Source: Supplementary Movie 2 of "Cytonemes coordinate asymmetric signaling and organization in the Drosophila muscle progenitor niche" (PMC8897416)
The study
The authors examine adult muscle progenitors (AMPs), stem cells associated with the Drosophila larval wing imaginal disc, which serves as their niche. They use fixed and live imaging and genetics to study thin cell projections called cytonemes (signalling filopodia) and the placement of the AMPs.

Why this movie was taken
It is part of the basic description of AMP cytonemes in living tissue. Wing discs were dissected and cultured ex vivo, with no knockdown or drug mentioned for this movie. According to the main text, AMPs in the live imaging carry the membrane marker CD2:GFP (green); the exact genotype is missing from the available legend. Disc cells have no evident marker here. It is a single 3D-rendered view in a ruled box, from spinning disc confocal imaging (40x oil objective). Frames are 1 min apart; the printed clock runs from 00:00 to 00:19, read as hours:minutes. Scale: 5 µm between two long ruler marks.

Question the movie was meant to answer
How do AMP cytonemes behave over time in a living wing disc?

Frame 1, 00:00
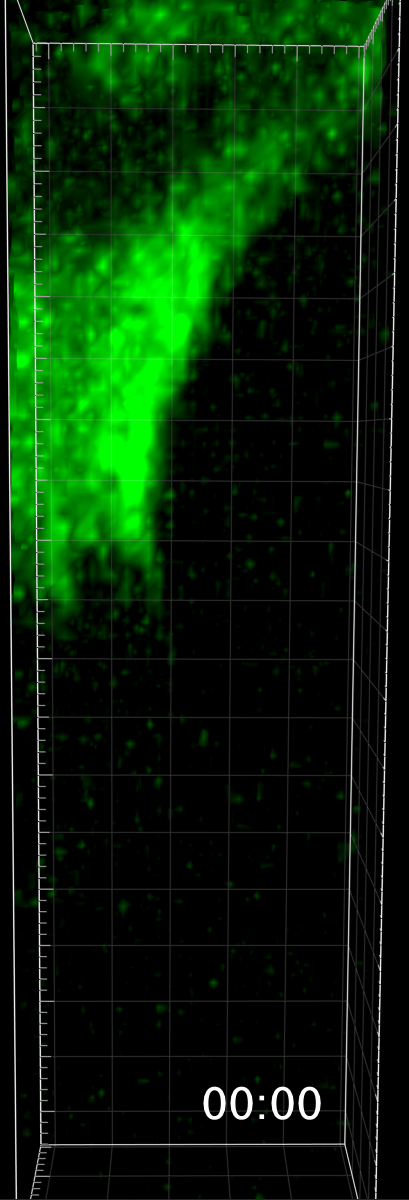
Adult muscle progenitors are the stem cells that will build the fly's flight muscles. They lie against the basal side of the wing disc's notum epithelium, which feeds and positions them as a niche. Other work shows that disc cells make FGF ligands (Pyramus and Thisbe), which the progenitors detect with the receptor Heartless. Cytonemes, thin actin-based extensions of the progenitor membrane, can carry such receptors directly to the source cells and may also help anchor a progenitor to its niche. This movie asks how they behave in living tissue: whether they stay fixed or keep extending and retracting.

CD2:GFP outlines progenitor membrane, so the signal here is a crowded group of progenitors whose individual borders cannot be separated. Their membranes are densest along one flank, probably where cells or their processes are packed or overlap. At the end of the group, the progenitors taper into a few short, blurred points a few micrometres long, which could be cytoneme bases or simply cell edges. No long cytoneme is clearly resolved yet. The dark region beyond may hold unlabelled disc cells or only medium, so what any projection would contact cannot be read from this view.

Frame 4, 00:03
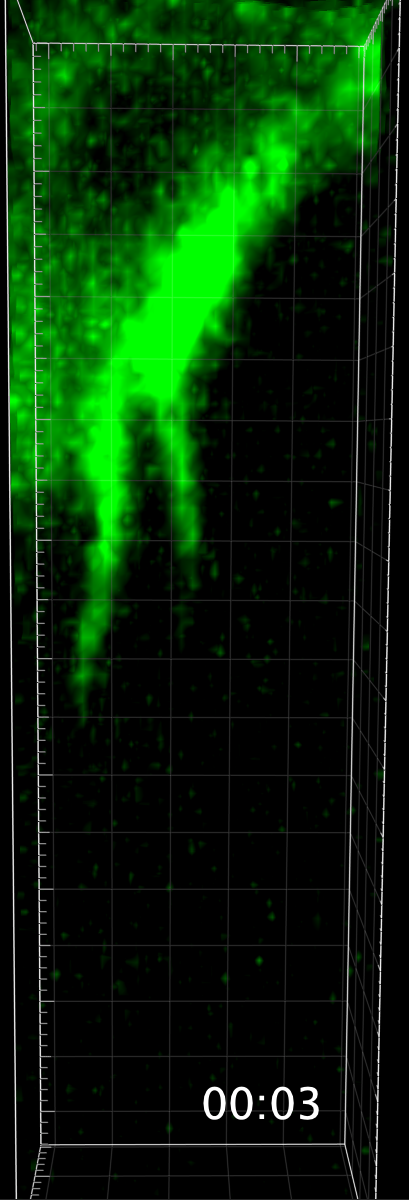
The progenitors now have two resolved processes, so cytonemes in this tissue can lengthen within minutes. The longer one advances about 4 µm between 00:01 and 00:02, then roughly 1.5 µm in the next minute, reaching about 13 µm from the fork. Such speed fits membrane pushed out by actin polymerising near the tip, although actin is not labelled here. The blurred points at the start were therefore probably cytoneme bases.

Its neighbour behaves differently: its tip makes little net advance and is faint by 00:03. It looks longer mainly because the dense membrane at its base has drawn back, moving the fork about 3 µm. The cell body may be pulling back, or its membrane may be flowing into the processes, but tissue drift could contribute. The two processes do not extend in step, which suggests local control within each one. Neither shows a visible target, so contact with disc cells remains unproven.

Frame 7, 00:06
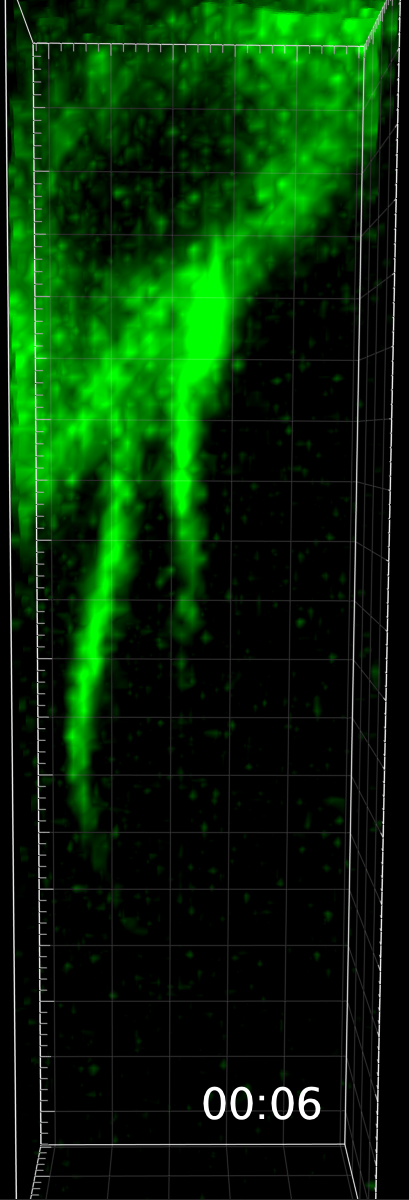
The longer cytoneme keeps growing, but in bursts rather than at a steady rate. Its tip gains about 1 µm by 00:04, roughly 4 µm in the next minute, then about 1 µm or less, ending about 18 µm from the cell group. With the earlier fast-then-slow phase, this suggests that extension repeatedly surges and stalls, probably as actin assembly at the tip outpaces rearward flow and then falls back toward balance. The shaft stays continuous while membrane at its base becomes less dense, so a bright base is not needed to maintain it.

The neighbouring cytoneme persists and brightens along its proximal part by 00:06, with its tip advancing at most a few micrometres. It now runs directly from a dense, spindle-shaped body, whereas the longer one emerges from dimmer membrane beside it. The earlier "fork" may therefore be two progenitors overlapping. The dense patches change each minute, which could reflect cell movement or focus shifts.

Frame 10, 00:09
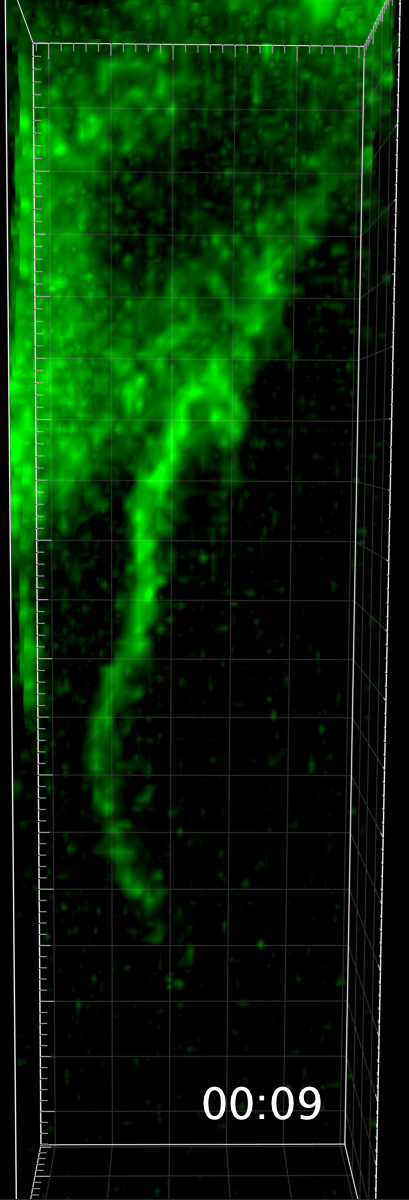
The two cytonemes now take opposite courses: one keeps extending while its neighbour is withdrawn, so these projections are transient and separately controlled. The neighbour thins at 00:07 with little change in reach, breaks into faint pieces by 00:08 and is only a short stub by 00:09. This is probably retraction, with actin disassembly and rearward flow outpacing assembly. However, a very thin shaft could persist below detection or leave the imaged volume.

The longer cytoneme gains about 2 µm per minute until 00:08, then stalls, and its faint distal end may be shortening slightly. Its outer part bends rather than extending straight, which could mean that the tip is steering, following an unseen surface or floating free without an anchor. Its base also shifts toward the neighbour, adding visible length that is not tip growth. Both bases now meet at one membrane edge, weakening the earlier two-cell reading, though overlapping cells remain possible.

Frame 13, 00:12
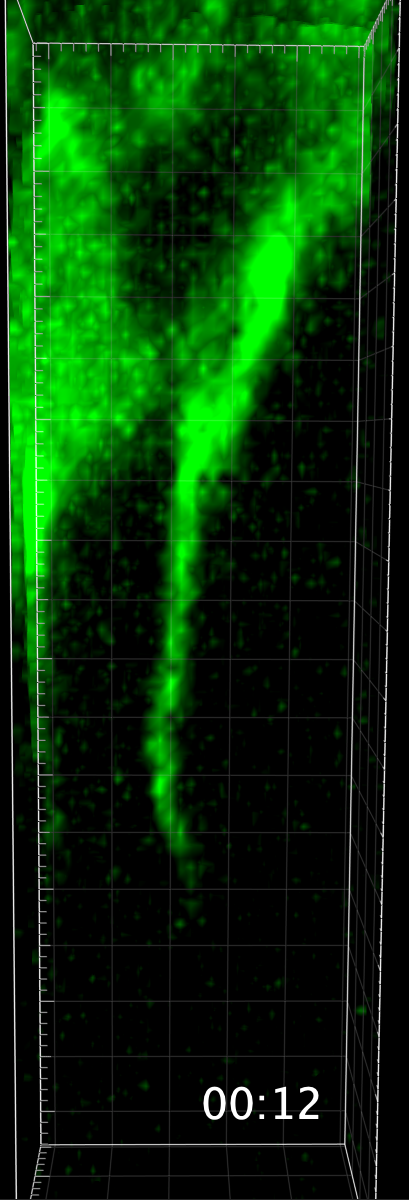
The remaining cytoneme has switched from growth to withdrawal, so it too is transient. Its tip holds until about 00:10, then retreats only about 1 µm per minute, roughly 2 µm by 00:12. The shaft stays continuous as it shortens, unlike the neighbour, which broke into faint pieces and does not visibly regrow from its stub. Actin disassembly and rearward flow probably now slightly exceed assembly at the tip.

The bowed shaft also straightens as it shortens, its middle swinging about 2 µm sideways. The base moves the same way by about 1 µm while the tip hardly moves sideways, so the shift could come from the base or the whole tissue, or from tension in the cell taking up slack. The tip slides back toward the cell, which argues against a firm distal anchor, although sample rotation may contribute.

A dense, spindle-shaped progenitor body appears behind the base at 00:10, then forms a bright, continuous path into the cytoneme by 00:12. This makes it the likely parent cell. Retrieved membrane could add to its signal, but such abrupt brightening more likely reflects the body moving into focus.

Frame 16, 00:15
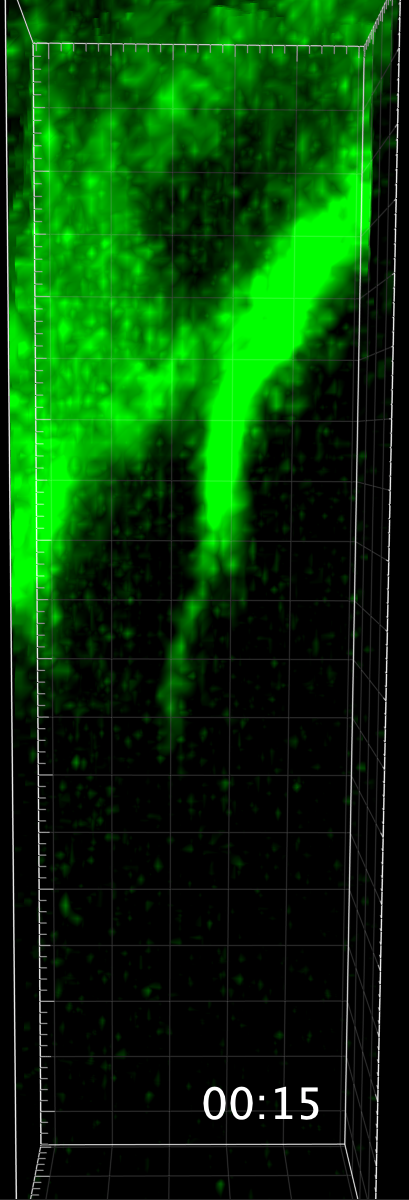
The cytoneme keeps withdrawing and loses about half of its thin length by 00:15. The tip steps back in every frame, so this is sustained retraction rather than a brief pause. The outer shaft also fades and narrows, suggesting that membrane is being drawn toward the cell as actin disassembly and rearward flow outpace assembly.

The progenitor's dense, thick part meanwhile extends forward into what had been thin shaft, so some of the shortening comes from the base advancing. Returning membrane may contribute, but a thin tube probably holds too little to explain the brightening of the whole spindle-shaped body. That body is more likely moving forward or coming into focus.

Its link to the cytoneme narrows to a dim bridge at 00:13, then becomes broad and continuous, which supports the parent-cell reading. Two faint strands leave the thick base at 00:13 and 00:14, so a second process may share this base, but no new long cytoneme grows out.

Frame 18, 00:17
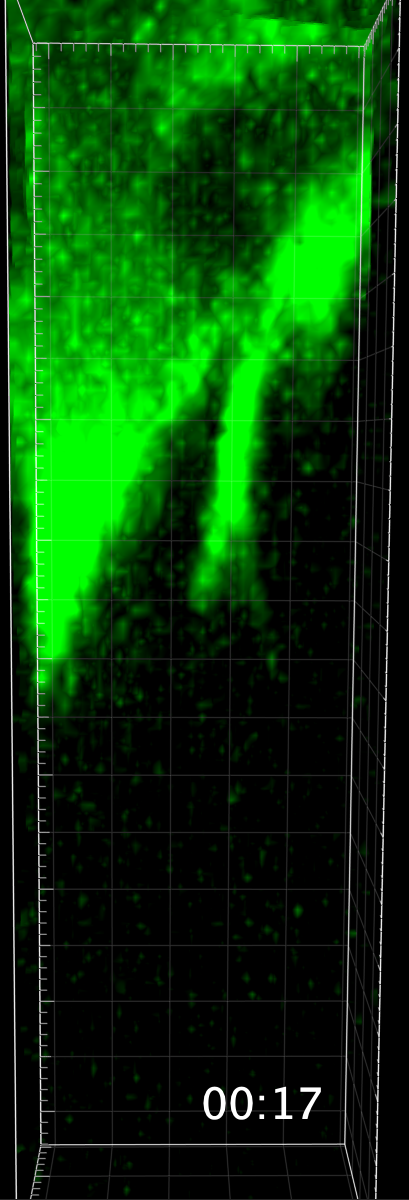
The cytoneme is now almost fully withdrawn, and its retraction speeds up: the tip retreats about 2 µm by 00:16, then roughly 4 µm in the next minute, leaving a stub of about 3 µm beyond the thick base. The base barely advances this time, so the shortening comes from the tip. The stub broadens and brightens as it shortens, consistent with membrane being reeled in as actin disassembles, although a faint outermost thread could have dropped below detection.

A second, fainter strand diverges from the same base, supporting the idea that one progenitor process can carry more than one projection. It has not become a long cytoneme.

The parent cell's dense body and stalk become joined by a narrower neck at 00:17, as membrane shifts or part of the cell leaves focus. Beside it, another dense group of progenitor membrane expands into a tapered wedge, its dense point advancing about 2 µm, mostly in the last minute. Such broad, rapid brightening probably reflects cells moving or entering focus rather than new membrane.

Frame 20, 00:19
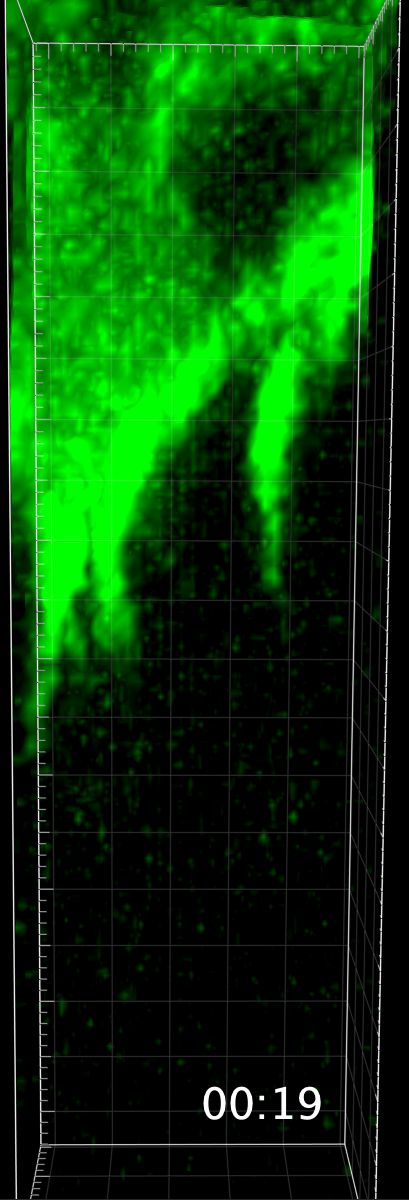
The original cytoneme finishes withdrawing while its sibling strand persists, so projections sharing one base may also be controlled separately. The first tip retreats about 2 µm by 00:18, and a minute later no separate stub is visible. The remaining thin process lines up with the second strand, now brighter and about 4 µm long. Its tip has not advanced; the thick base has drawn back, exposing more of it. Membrane from the lost projection may be feeding this strand, but a shift in focus could also brighten it. The link to the presumed parent body has dimmed to a gap, leaving that assignment less certain.

The neighbouring progenitor wedge advances another 2 to 3 µm by 00:18, then its leading point dims as a cleft separates it from a second, blunt prong. These may be two overlapping cells resolving, or broad protrusions. The wedge's flank and the cytoneme's base shift sideways in the same direction, so movement or rotation of the tissue may bring some of this membrane into view.

Over 19 minutes, these cytonemes extend, stall and retract within minutes, so they are dynamic projections rather than fixed tethers over this period, though no target contact was visible.

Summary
Adult muscle progenitors sit against the wing disc, their niche, and extend cytonemes. In other work, notum cells express the FGFs Thisbe and Pyramus while progenitors express their receptor Heartless [PMC8021398], and progenitor cytonemes carry other receptors such as Frizzled [PMC4423120]. Here CD2:GFP reports only progenitor membrane. At 00:00 the crowded cells show only short, blurred points. By 00:03 two cytonemes are resolved. One grows in bursts to about 18 µm at 00:06 and about 20 µm along its curved shaft at 00:08–00:10. Its neighbour fades to a stub by 00:09. The survivor stalls around 00:08–00:10, then withdraws, slowly at first and fastest at 00:16–00:17, and is no longer distinct at 00:19, while a shorter strand from the same base remains. Changing actin assembly, disassembly and rearward flow probably drives this cycle, but actin is unlabelled. From 00:15 to 00:18 a neighbouring progenitor group advances a broad wedge by about 5 µm; by 00:19 it has split into two prongs.

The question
The movie answers this partly. It shows clearly that AMP cytonemes can be dynamic: they extend (00:00–00:08), stall (around 00:08–00:10) and retract (00:10–00:19) within minutes, and neighbours do so out of step (00:06–00:09). Growth and withdrawal both reached about 4 µm per minute. Only two long projections and one short strand were followed in a single explant, so typical lifetimes and rates remain unknown. The survivor's base lies near the neighbour's former position by 00:12, so tracing identity between them carries some risk. With disc cells unmarked, the movie cannot show contact, signalling or anchorage.

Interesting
First, growth and withdrawal are both uneven but have similar top speeds. Growth steps range from about 1 to 4 µm per minute, and withdrawal starts near 1 µm per minute before reaching about 4. This fits a shifting balance of actin assembly and removal better than a sudden collapse. Confidence is moderate, given one-minute sampling and faint tips. In other work the formin Diaphanous was knocked down to deplete progenitor cytonemes [PMC4423120]; faster imaging of labelled actin with formin or Arp2/3 inhibition would test the balance here.

Second, strands sharing a base have different fates: one disappears by 00:19 while the other persists. Control may be local, perhaps through contact or receptor occupancy. Confidence is moderate to low, because cells may overlap and the short strand lies on the flank where the neighbour had been. Sparse single-cell labelling with tagged Heartless and a disc membrane marker would help.

Third, the cytoneme base shifts sideways by roughly 3 µm from 00:12 to 00:19. The wedge's flank and the membrane-poor area behind the base shift the same way by about 2–3 µm, so drift or rotation of the tissue is a serious explanation. Progenitors may also be changing position or shape as projections withdraw, but confidence is low. Nuclear labels and fixed disc landmarks would distinguish these.

